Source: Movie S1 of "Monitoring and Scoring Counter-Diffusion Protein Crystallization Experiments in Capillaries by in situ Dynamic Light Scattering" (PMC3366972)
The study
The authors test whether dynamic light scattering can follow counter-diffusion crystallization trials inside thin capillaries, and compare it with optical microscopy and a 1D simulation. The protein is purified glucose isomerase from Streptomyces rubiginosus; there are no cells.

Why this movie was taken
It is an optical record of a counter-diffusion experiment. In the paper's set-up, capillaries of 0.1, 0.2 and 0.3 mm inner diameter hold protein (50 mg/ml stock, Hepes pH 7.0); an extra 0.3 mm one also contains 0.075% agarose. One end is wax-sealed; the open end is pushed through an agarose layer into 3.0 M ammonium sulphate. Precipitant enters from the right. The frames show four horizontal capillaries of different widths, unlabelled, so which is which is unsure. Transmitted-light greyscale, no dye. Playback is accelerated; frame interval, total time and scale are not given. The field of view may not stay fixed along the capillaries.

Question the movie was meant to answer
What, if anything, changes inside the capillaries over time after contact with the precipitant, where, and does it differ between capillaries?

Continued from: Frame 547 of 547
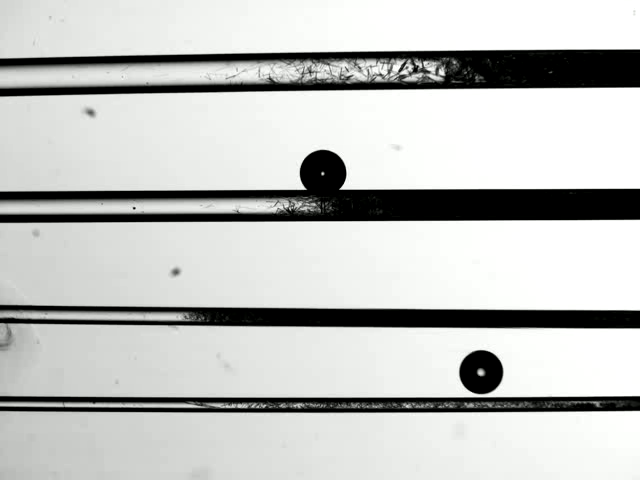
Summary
Glucose isomerase starts dissolved and leaves solution as ammonium sulphate, which diffuses much faster than the protein, enters from the open mouths. The narrower capillaries already hold dark material at frame 1. The second-widest precipitates by frame 3 and the widest, delayed, by frames 5-9. Dense, unresolved solid fills the mouths first. By frame 59, separate grains form ahead of it in the wider tubes. By frame 175, rods are clear in the widest, while the third keeps a compact front that turns spiky later (frames 317-473). The third front runs at a nearly constant pace per frame until about frame 300, then at roughly half of it or less. In the narrowest, an isolated streak grows ahead of the patchy fill from about frame 317, and the fill stops on reaching it near frame 430. Between frames 399 and 547, existing solid thickens, tufts in the second-widest grow into needle sprays, and deeper solution stays largely clear. Denser nucleation near the salt and sparser nucleation further in fit supersaturation falling with depth. The field shifts by frames 99 and 175, so those retreats are not dissolution.

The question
The movie answers this partly. It clearly shows that protein solid forms first at the salt entrance and progresses inward in all four capillaries (frames 1-59, then 175, 399 and 547), with separate particles ahead of dense solid. The capillaries also differ: long straight rods in the widest, finer particles and radiating tufts in the second-widest, a compact front in the third, and a patchy fill in the narrowest (frames 399 and 547). It does not show why. The tubes are unlabelled, unreplicated and started at different times, so neither bore nor agarose can be credited. Without scale, frame interval or resolved facets, diffusion rates and crystallinity also remain open.

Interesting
First, growing solid seems to hold back new solid ahead of it. In the narrowest, the fill halts at a straight streak that keeps darkening (frames 430-547). In the widest, opaque solid fills up to a cross-bore edge by frame 387 and stays there, while only sparse rods appear beyond. The halts are clear; local protein depletion is a guess. Mapping dissolved protein by ultraviolet absorption could test it.

Second, needle sprays in the second-widest stay on the lower wall as they grow (frames 317-545), and one line lengthens across the bore from the upper wall (frames 410-437), suggesting nucleation on glass or settled particles. I am fairly confident they are fixed, less so that they are crystals. Coated or inverted capillaries would test the origin; X-ray diffraction would test crystallinity and exclude salt crystals.

Third, the third capillary's front is much more compact than its neighbours' until late, perhaps because nucleation there is denser, from seeds, impurities or faster salt entry. In other work on this enzyme, filtering the stock changes how many crystals form (PMC8851477), so seeds are plausible. The front also slows near frame 300, as its edge turns spiky. Both are clear, their causes unknown. Labelled replicates with filtered protein and a tracer for salt entry would separate these.

